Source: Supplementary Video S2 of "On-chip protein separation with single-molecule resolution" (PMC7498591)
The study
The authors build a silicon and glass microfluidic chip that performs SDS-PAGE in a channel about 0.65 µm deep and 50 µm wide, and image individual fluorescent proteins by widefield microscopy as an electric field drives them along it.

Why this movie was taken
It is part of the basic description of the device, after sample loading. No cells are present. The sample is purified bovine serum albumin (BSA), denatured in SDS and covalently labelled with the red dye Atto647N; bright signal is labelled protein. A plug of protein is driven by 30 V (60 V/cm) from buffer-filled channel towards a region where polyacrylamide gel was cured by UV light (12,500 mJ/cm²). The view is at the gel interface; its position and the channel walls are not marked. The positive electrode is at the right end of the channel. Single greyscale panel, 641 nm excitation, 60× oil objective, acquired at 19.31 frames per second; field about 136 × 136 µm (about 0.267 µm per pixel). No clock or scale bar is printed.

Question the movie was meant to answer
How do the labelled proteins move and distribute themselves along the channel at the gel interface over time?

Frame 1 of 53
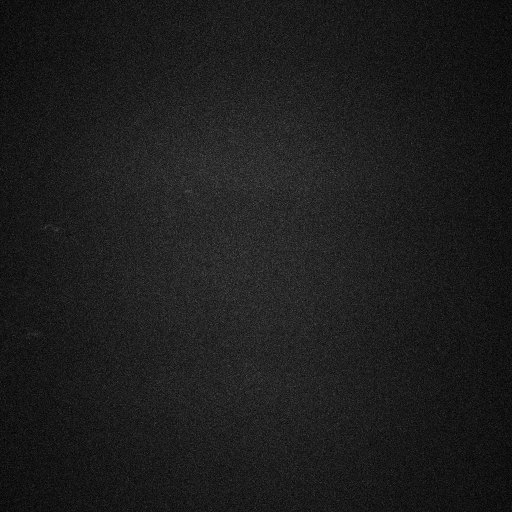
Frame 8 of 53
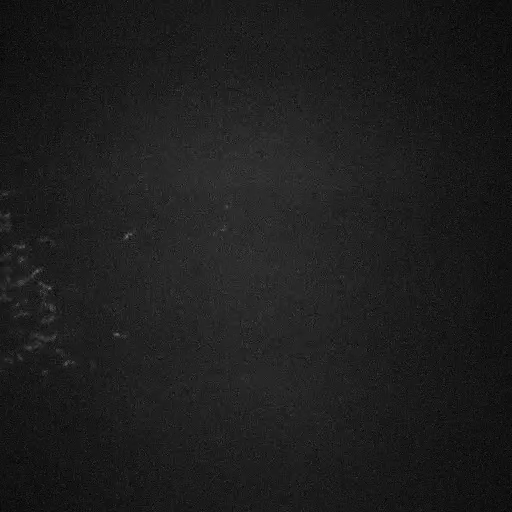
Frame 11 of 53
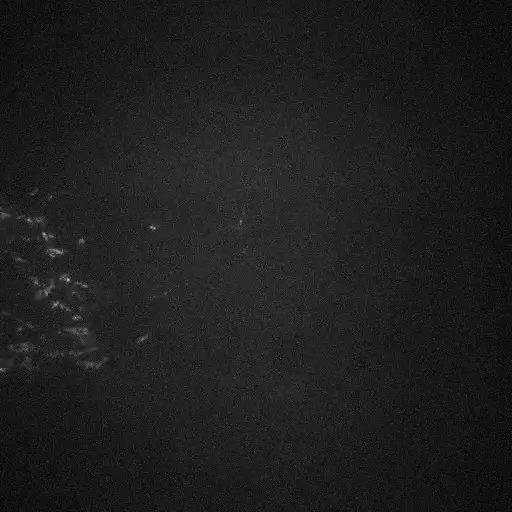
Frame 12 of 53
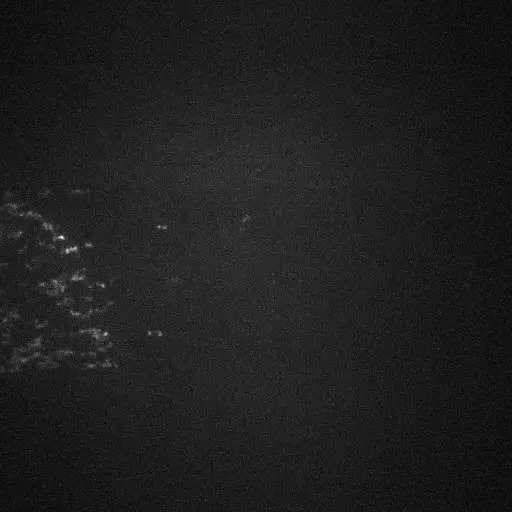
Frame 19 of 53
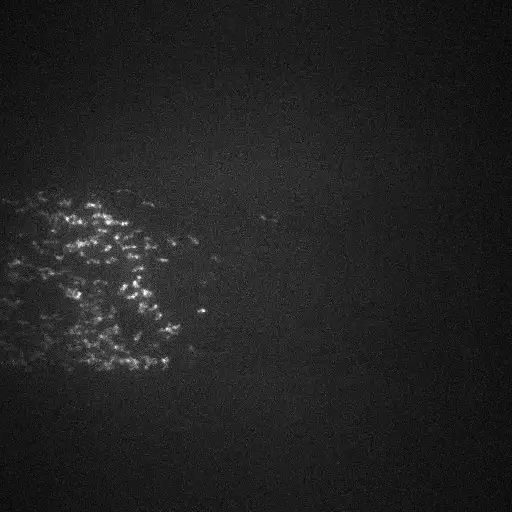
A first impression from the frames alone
BSA slows over tens of micrometres rather than at a sharp gel edge. In the frames, molecules enter at about 60 µm/s, pass through intermediate speeds over roughly 40 µm, then settle near 7-10 µm/s. Early forerunners and late tail molecules have broadly similar speeds at the same place, so the slowing belongs to position and not to time or crowding. Established: UV-cured polyacrylamide can have loose edges from stray light, diffusing radicals and oxygen. Inference: the mesh density is graded, which sets how sharply a protein band can be stacked and how reproducibly separation starts. A local field gradient could contribute.

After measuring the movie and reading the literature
Proteins slow gradually entering an on-chip gel
In one movie, fluorescent albumin molecules lose most of their speed over about 60 micrometres on entering a light-cured gel, and in a second movie they regain speed gradually on leaving it, so the gel's ends behave as graded zones, not sharp walls.

The cause is not settled by these movies: there is no ungelled channel and no UV-dose series, and the test for friction came out mixed at the entrance. What is seen is clear, in one entrance movie and one exit movie.

At the entrance, albumin slows smoothly from 71 µm/s at the left of the view to 9 µm/s at 68 µm, alike in the top, middle and bottom of the channel. Speed is already falling where molecules come into view, so the zone is at least 60 µm long, more than the reader's 40. Simulated sharp edges give an abrupt drop through the same analysis. All 6 qualifying isolated tracks slowed, but only between 48 and 68 µm. Early and late molecules move alike at the same place, within 10-20%. Position therefore dominates over time and crowding.

Denser gel should damp sideways wandering along with forward speed; a weaker field should reduce only forward speed. At the exit (S4), where molecules are sparse, 42 of 43 sped up, and over the last 40 µm sideways diffusion rose in proportion to speed (log-log slope 1.01, CI 0.71-1.24). That supports a gradient of resistance there. Over the first 32 µm of that view the same test is undecided (slope 0.27, CI -0.67 to 1.21).

At the entrance, the inner 20 µm behaves like graded mesh in the pooled data. In the outer 45 µm, speed more than halves while diffusion stays flat or rises. A field or flow gradient near the junction could do this; Fig. S1 draws the exposure starting only about 65 µm from the loading arm. But speed/diffusion recovers further in, which a falling field would not give, so crowding may be biasing the diffusion estimate. The ratio also differs several-fold between the two movies, unexplained. I put mesh as main cause at the entrance at about 60%.

The source reports slowing and stacking, draws the edges as lines and calls in-gel speed uniform; it gives no speed profile. Its Fig. S3 looks sharper by eye, with dose and gel concentration described inconsistently.

Loose edges are a known kind of defect: in another gel, oxygen and mask scattering cost ~65 µm per side (PMC6318686), and photopolymerised gradient gels are made on purpose (cited in PMC12840620). What is left as new is the single-molecule map of such an edge. An ungelled control, a dose and degassing series, and sparse raw tracks at the entrance would decide the cause.

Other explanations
(a) Field or flow gradient in the outer 45 µm at the entrance, from the T-junction (exposure drawn to start ~65 µm from the loading arm, read by eye from Fig. S1), silicon leakage or conductivity. For: flat diffusion there and 10-18% speed drift. Against: speed/diffusion recovers to ~6 inside, and a lower field should keep it low. About 35% as a contributor, 10% as whole cause. No field measurement exists.
(b) Sharp edge blurred by diffusion or windows: excluded by simulation, <3%.
(c) Crowding as main cause: S4 is sparse and graded, and 6 of 6 isolated S2 tracks slow; <5%. Crowding as a bias on S2 diffusion is not excluded.
(d) Voltage changing in time: late molecules still arrive at 60-70 µm/s while earlier ones crawl; <5%. 
(e) Mixture of sizes or labelling: explains plateau spread and the S3 trend with time, not slowing within one track.

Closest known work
Nearest opened: PMC6318686 (passages). PNIPAAm gel patterned through a 400 µm aperture in air came out 270 µm wide, ~65 µm lost per side, attributed to oxygen and mask-edge scattering. Same length scale and kind of cause; different gel, and edge position is measured, not protein transport.
PMC7498591 (source, opened): same movies; slowing and stacking, no graded profile.
PMC12840620 (passages): review of gradient gels, citing Lo et al. 2008 on photopolymerised diffusion-defined gradient gels for on-chip protein sizing (seen as a citation only, not opened). Deliberate gradients.
PMC8701177 (one passage): same photoinitiator and 365 nm light on a chip; no edge speed profile in it.
PMC4382680 (opening of abstract only): oxygen diffusion shapes photopolymerised structures.
Left as new: a single-molecule speed profile at an undesigned gel edge, with sideways diffusion as a friction test at one exit.

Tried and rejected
First 2-D correlation diffusion: unstable in sparse windows, replaced by bootstrapped windows with simulations. Simulations themselves scatter between seeds, so diffusion comparisons are about 2 sigma. S2 link tracking: used for speed only, because its sideways gate narrows with expected speed. S3 as a flat mid-gel control: failed, 12.0 to 8.1 µm/s over ~100 µm. My earlier claim of '21 of 22' S4 molecules is replaced by the broader 42 of 43. Literature searches found no speed profile at a photopolymerised protein-gel edge; Lo 2008 was not found by search.

